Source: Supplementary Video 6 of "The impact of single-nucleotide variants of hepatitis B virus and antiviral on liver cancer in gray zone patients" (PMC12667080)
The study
The authors follow patients with chronic hepatitis B and, in cultured cells, express whole-genome hepatitis B virus (HBV) plasmids, wild type or with changes in the pre-S/S region, to test what they do to mitochondria and metabolism.

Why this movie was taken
It is one of nine live-cell movies of Huh7 human liver cancer cells, comparing an empty vector with wild-type and mutant HBV plasmids. If the numbering is right, these cells carry the genotype C clone TW1138 with the single-nucleotide variant T53C. Mitochondria are labelled with MitoTracker Red (red). Single panel, fluorescence confocal microscopy. The printed clock runs from 0 to 700 sec; the legend of Video 1 states 50 frames at 2-min increments, which does not match this clock. Scale bar 10 µm.

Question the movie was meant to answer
What shape are the mitochondria in these transfected cells, and how do they move over time?

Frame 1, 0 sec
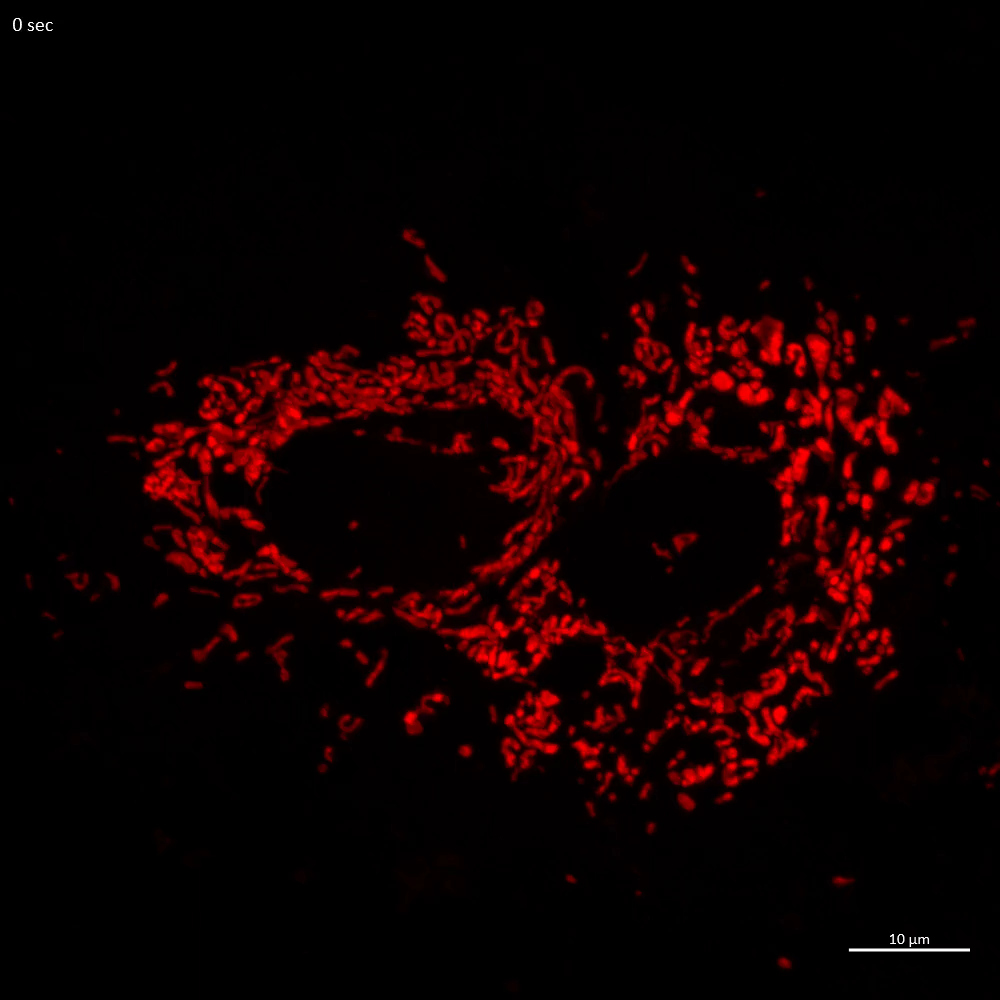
Two neighbouring Huh7 hepatoma cells hold their mitochondria packed around the nuclei, which appear as large unlabelled ovals; other unlabelled pockets in the cytoplasm are probably vacuoles or lipid droplets. MitoTracker Red accumulates in mitochondria that maintain a membrane potential, so its widespread uptake suggests most were energized when loaded. Mitochondrial shape normally reflects a balance: mitofusins and OPA1 join the membranes, Drp1 divides them, and motors carry the organelles along microtubules. In other work, HBV, particularly its X protein, pushes this balance toward Drp1-driven fission and mitophagy. The experiment asks whether a viral genome, here probably the T53C variant, changes mitochondrial form and movement.

At the start, neither cell has one long, connected network. The left cell keeps slender, often curved tubules, bundled along its nucleus and on the side facing its neighbour. The right cell has more short rods, beads and thick, bright bodies, especially on its outer side, which suggests fragmentation with some swelling, though tight clustering could also merge separate mitochondria into blobs. Curled and ring-like forms occur in both, and isolated short mitochondria lie toward the periphery. Nothing marks which cell expresses the plasmid, so this difference cannot yet be attributed to HBV.

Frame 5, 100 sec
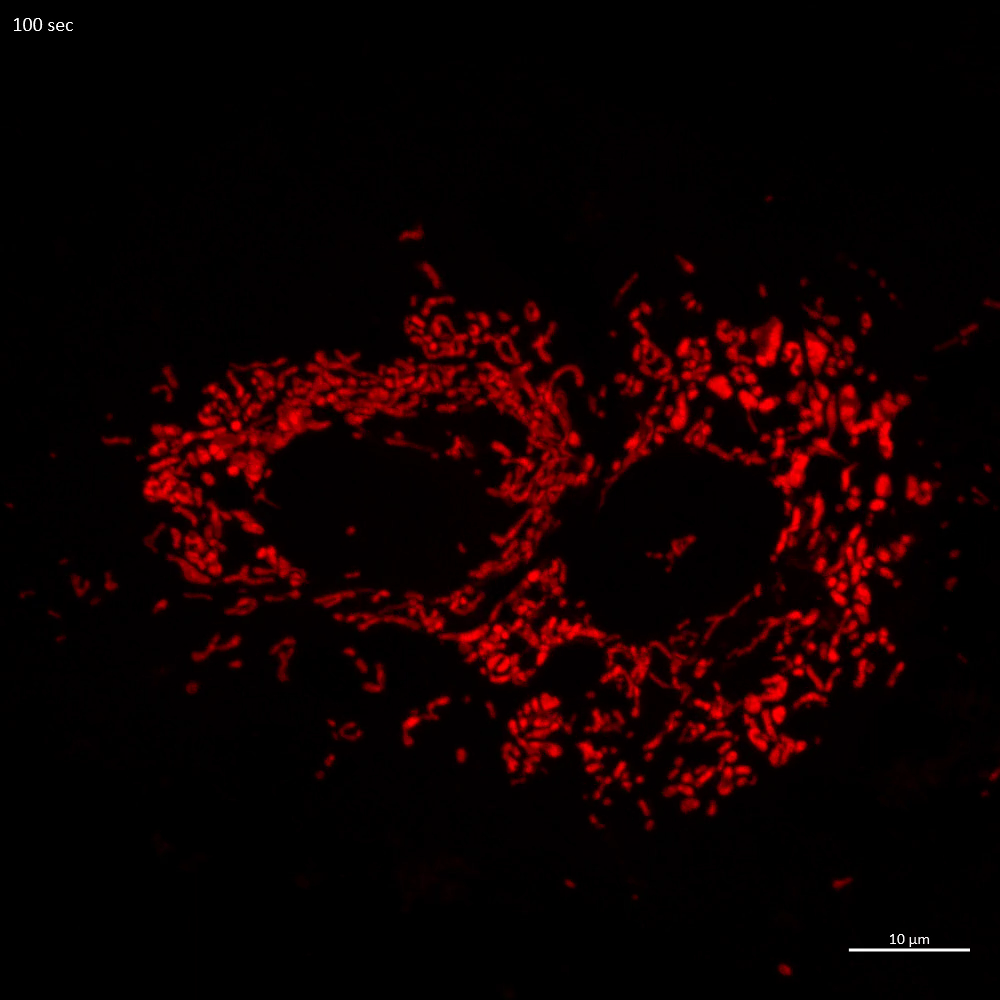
Over 100 s, both cells mostly rearrange their mitochondria locally and leave the overall layout intact. Most mitochondria bend, pivot or shift by about a micron or less, as expected for organelles held by microtubule tethers and crowding and jostled by the cytoplasm. At the left cell's upper margin a tubule stands out from the mass at 50 s and lies folded back at 100 s. Motor-driven runs can be faster than this, but brief ones would be missed because the image updates only about every 50 s.

The right cell keeps its thick, bright bodies in nearly the same place, so they are not fleeting overlaps, though stable clusters remain possible. These bodies are not inert: by 100 s one has a thin process about 2.4 µm long that was not visible at 50 s, and another, on the cell's outer side, has drawn a tapering tip out until it almost touches a separate rod. Motor pulling would explain both, as could entry into focus. Below the nucleus, short pieces give way to a longer, beaded line, by fusion, alignment or focal drift. The left cell remains more tubular, and neither cell shows a wave of fragmentation.

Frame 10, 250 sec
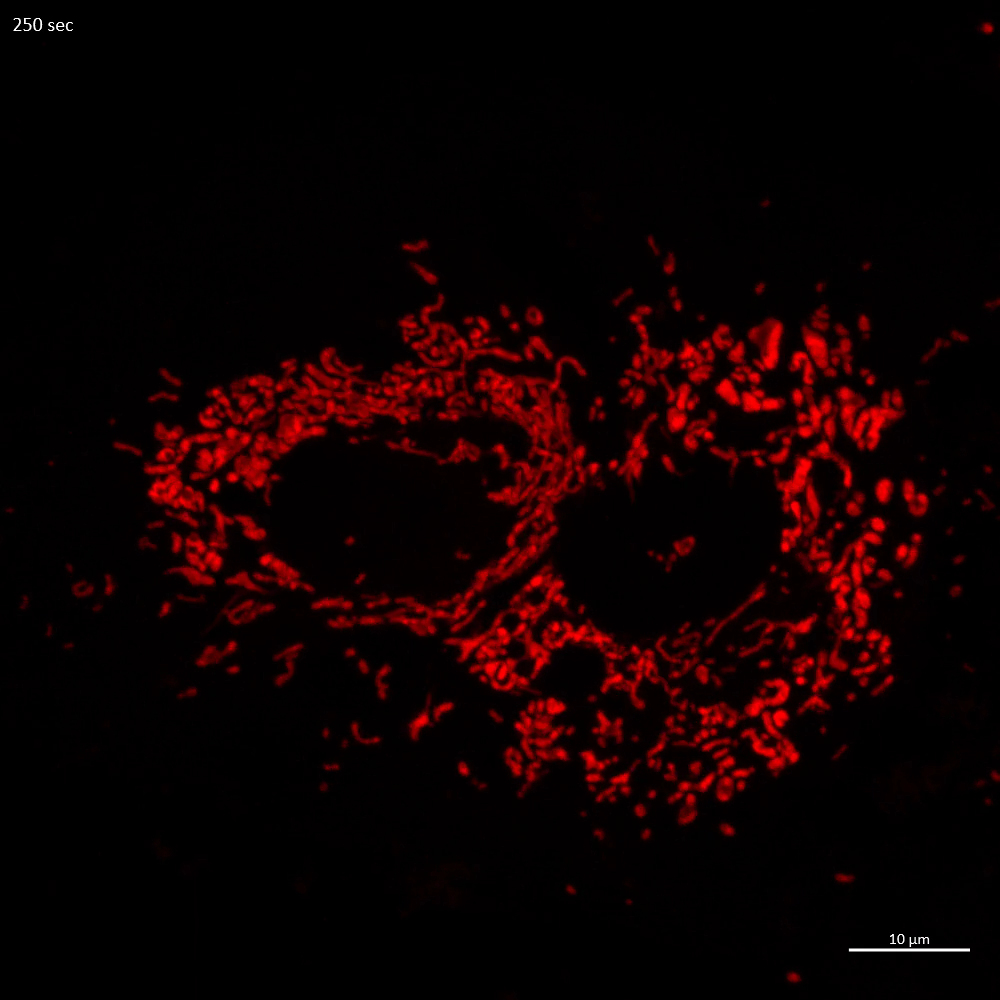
The right cell probably joins two mitochondria on its outer side. The thick body that was reaching toward a neighbouring rod still shows a dim gap at 150 s, but by 250 s the two form one continuous arched tubule. This fits end-to-end fusion, although tight contact would look the same because the label cannot report mixing of contents. Meanwhile the thin process drawn from another thick body at 100 s is replaced by a short, detached curved piece at 150 s and is gone at 250 s, consistent with a pulled tubule breaking off or leaving focus.

Above the right nucleus, on the side facing its neighbour, a chain that lay along the nuclear edge gives way to a compact cluster with a thin end reaching over the nucleus. A branched mitochondrion farther along that edge also sends a side branch of about 2 µm over it. Below the nucleus, a beaded line now looks smoother, while neighbouring tubules appear as shorter pieces.

Most of this change appears after 150 s, but the next image comes 100 s later, so it need not mean faster dynamics. Thick bodies persist, the left cell remains mostly tubular, and neither shows net fragmentation or network-wide fusion.

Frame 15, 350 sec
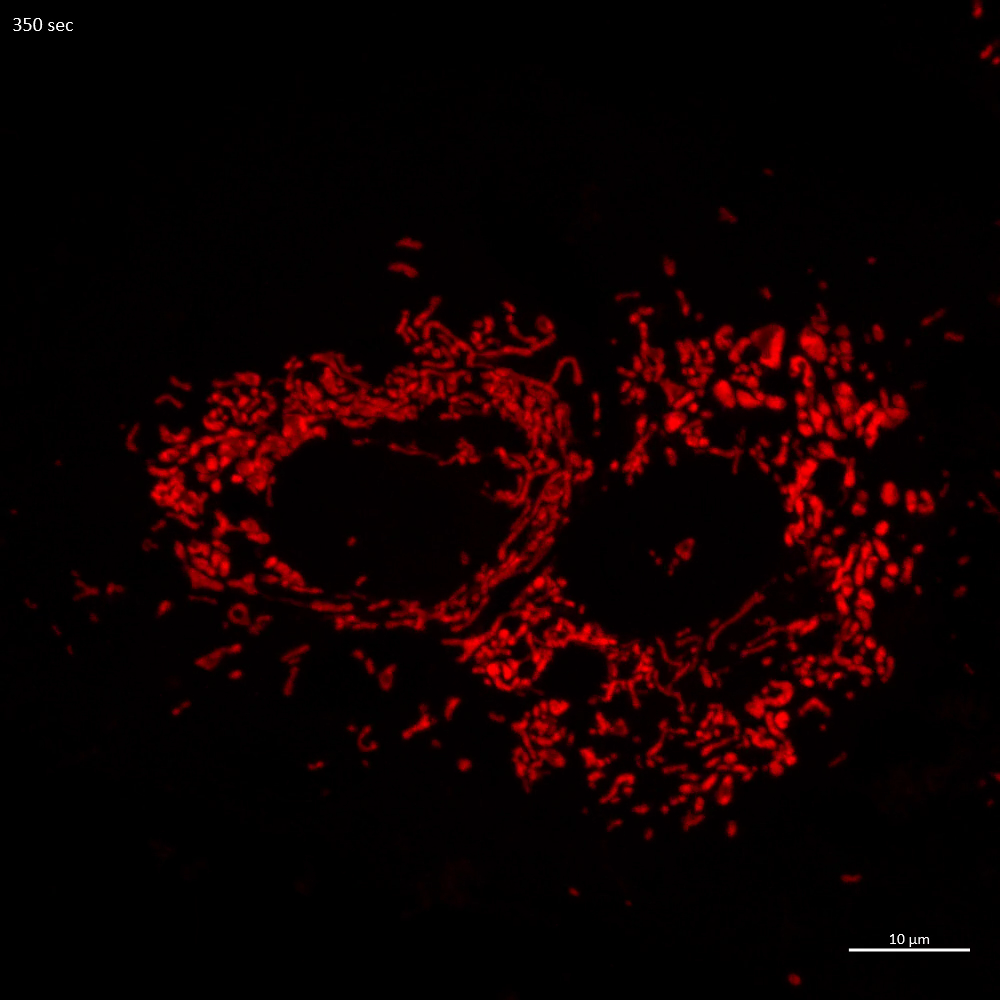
The left cell briefly sends out thin mitochondrial tubules. At 300 s a straight strand almost 5 µm long crosses the upper edge of its nucleus and links two mitochondrial clusters, and another of similar length runs over the nucleus's lower side; neither is visible at 250 or 350 s. Motor-driven extension and retraction would fit, as would brief entry into the focal plane.

The scattered peripheral mitochondria have more free space and move farther. Above the left cell, a short rod pivots and shifts by about 2 µm. At the right cell's upper edge, a compact mitochondrion at 250 s gives way to a thin, beaded one about 5 µm long, farther along the edge, at 300 s; by 350 s a compact one lies about 2 µm away. One organelle that was stretched along a track and then recoiled would explain all three, though its identity is not certain.

Below the left cell, a branched body gives way to two separate pieces, consistent with fission or with touching mitochondria pulling apart. Beneath the right nucleus, short pieces now read as a longer curved tubule. In the right cell the largest wedge-shaped body rounds up but stays solid, and the arched tubule remains joined. Neither cell shows net fragmentation.

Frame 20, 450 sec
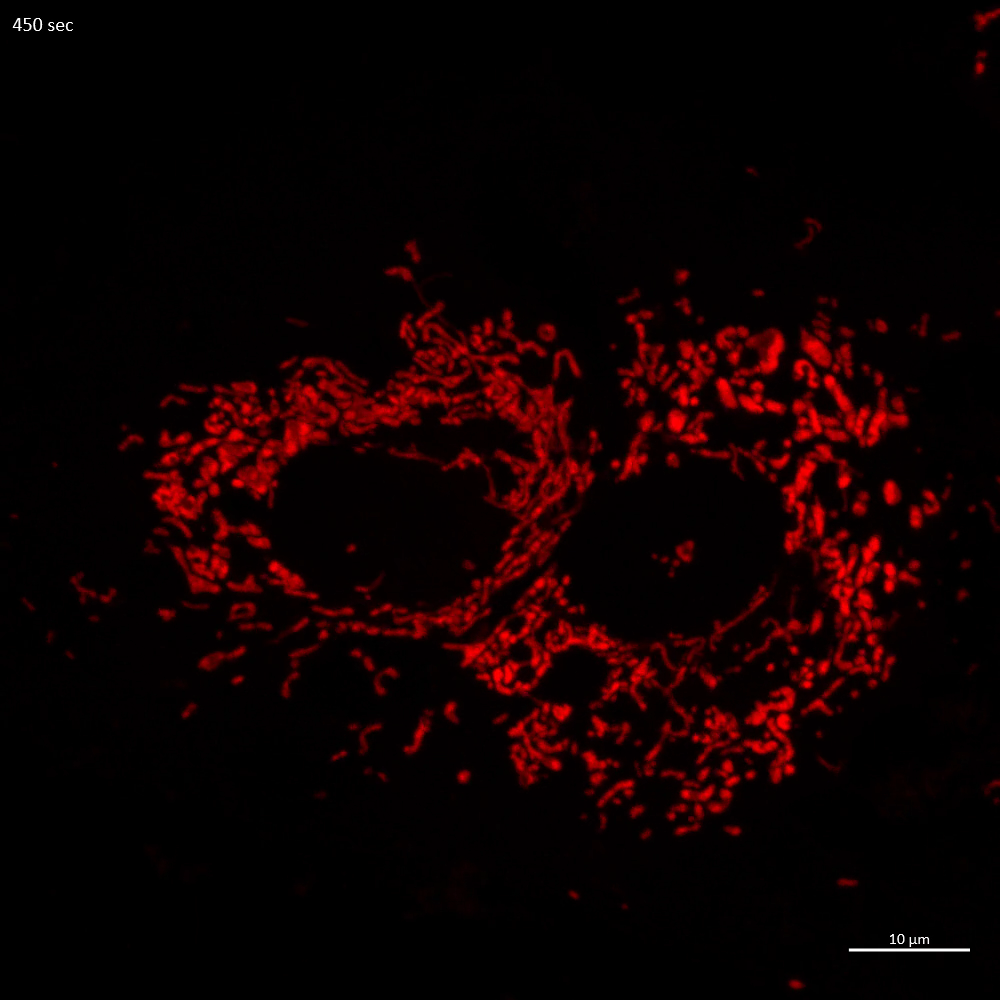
The left cell is again drawing thin mitochondrial tubules out of its dense mass. At 450 s a slender strand links the mass to a short mitochondrion above it and carries a side branch about 2.5 µm long. Another, almost 4 µm long, lies over the edge of the nucleus at 400 s, and by 450 s a shorter, curved one nearby joins two clusters that a strand also bridged at 300 s. In other cells, the kinesin KIF5B extends and retracts such tubules along microtubules, and they can fuse with neighbours [PMC7478960]; here, entry into the focal plane could look the same.

At the edge above the right cell, a mitochondrion disappears from its 350 s position and one is seen about 6 µm away at 400 s with a thin trailing tail, suggesting transport of at least 0.1 µm/s if it is the same organelle. On the left cell's side facing its neighbour, the link between a hooked tubule and the mitochondrial bundle thins markedly, as before fission or as one end tilts out of focus.

Below the right nucleus, one long tubule persists while another gives way to a shorter curve and beads, consistent with local fission. Fragmentation has not spread in either cell.

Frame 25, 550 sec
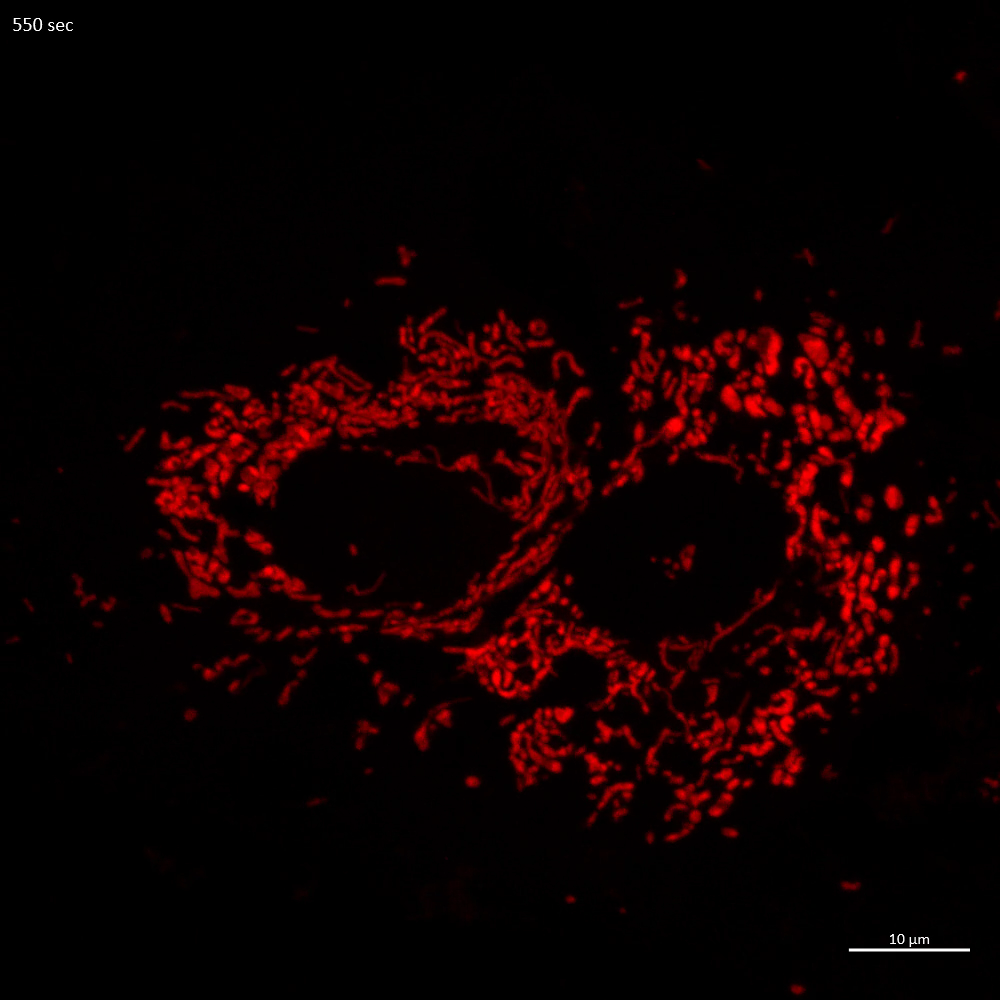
At the right cell's upper edge, a mitochondrion probably divides and sends one part away. The curved mitochondrion lying there at 450 s is succeeded at 500 s by a longer piece close to the same site and a shorter one about 5 µm farther along the edge, and their summed signal nearly equals the original's. This favours fission followed by motor transport, although the shorter piece could have arrived from elsewhere.

The branched mitochondrion at the right nucleus's upper edge extends its existing side branch from about 2 to 4 µm over the nucleus at 500 s, and only a short stub remains by 550 s. The branch must lie in cytoplasm above, below or folded into the nucleus; motor pulling followed by recoil would fit, as would tilt. Nearby, separate pieces and a thick body become linked by a slender bridge that persists at 550 s, by fusion or as a tubule drawn from the thick body.

In the left cell, the hooked tubule facing the neighbour is now fully detached from its bundle. The strand noted at 450 s is reduced to a faint fragment at 500 s and gone by 550 s. Below that cell, a short mitochondrion draws out a tail about 4 µm long that bends over by 550 s. Neither cell shows net fragmentation.

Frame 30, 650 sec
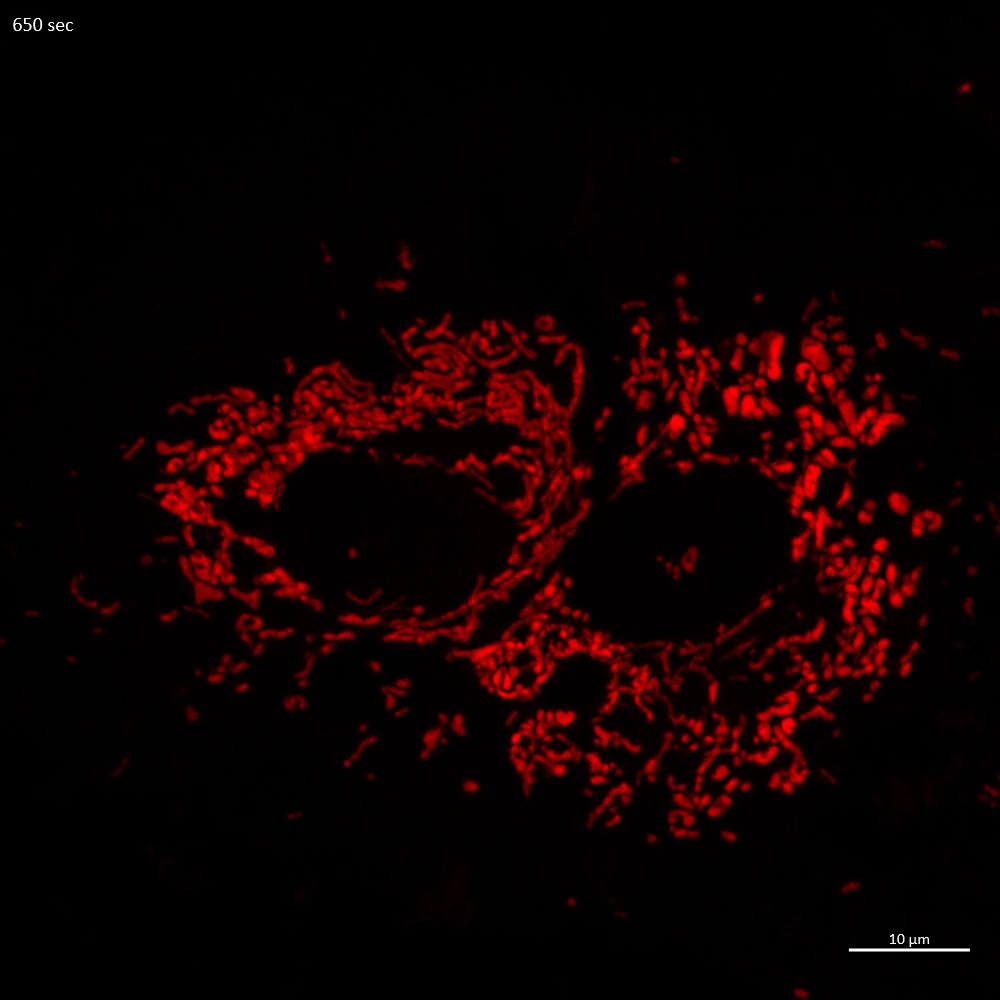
The left cell probably fuses two mitochondria on the side facing its neighbour. The hooked mitochondrion and the rod beneath it are still separate at 600 s, but by 650 s they form one continuous looped tubule about 8 µm along its curve. End-to-end contact without membrane fusion would look the same. Beside the left nucleus the change is opposite: a loop closed by a thin strand at 550 s is open by 600 s, with two free-ended tubules in its place at 650 s, consistent with fission.

At its upper nuclear edge, the right cell's branched mitochondrion straightens at 600 s into a tubule 6-7 µm long reaching over the nucleus, and by 650 s it appears as two pieces with a gap between them. Division of a stretched tubule would fit, though tilt out of focus remains possible. On the outer side, the arched tubule that had stayed joined since 250 s comes apart by 650 s. The nearby bridge to the thick body persists for at least 150 s, favouring a physical link over chance overlap.

Along the right cell's edge, the shorter mitochondrion moves on by almost 4 µm. Many thick bodies persist, and joining and separating remain local, without net fragmentation.

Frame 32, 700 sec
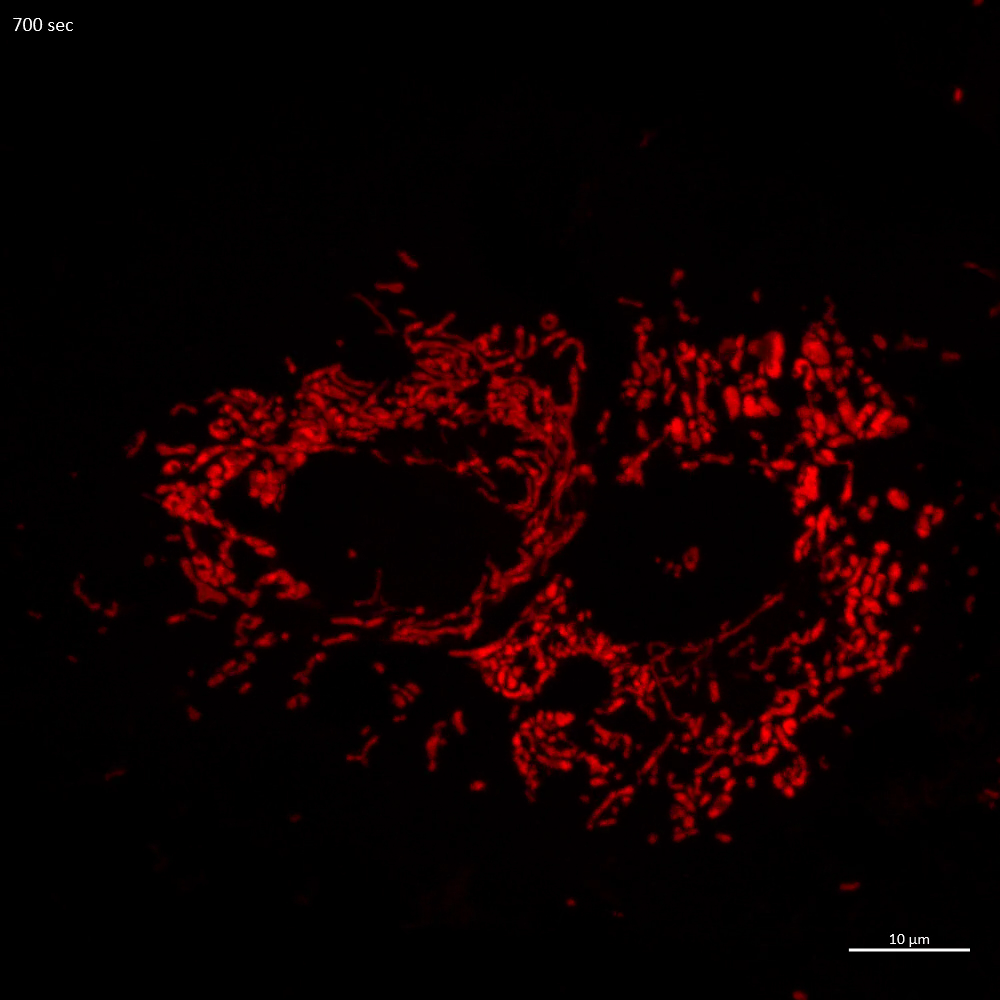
The left cell again sends thin mitochondrial tubules outward. A strand 4-5 µm long now projects from its upper margin, close to where a thin tubule already protruded at 650 s and a few microns from the 450 s strand. A curved tubule that already lay across the lower edge of the nucleus swings up to point about 3 µm over it. Repeated extension favours motor pulling, though tilt into focus remains possible.

The fusion suggested at 650 s looks less certain: signal at the junction between hook and rod falls by about half, yet does not vanish as it had at 600 s, so the two may be constricting, or may only touch. In the right cell the two parts of the arched tubule show signal between them again, which suggests flexible contact or repeated joining rather than permanent separation. The bridge to the thick body has lasted about 200 s, and the mitochondrion moving along the cell edge advances by nearly 4 µm.

Over the whole recording, the left cell stays tubular and the right keeps its rods and thick bodies. Mitochondria remodel locally in both, but two cells with no expression marker cannot tie any of this to T53C.

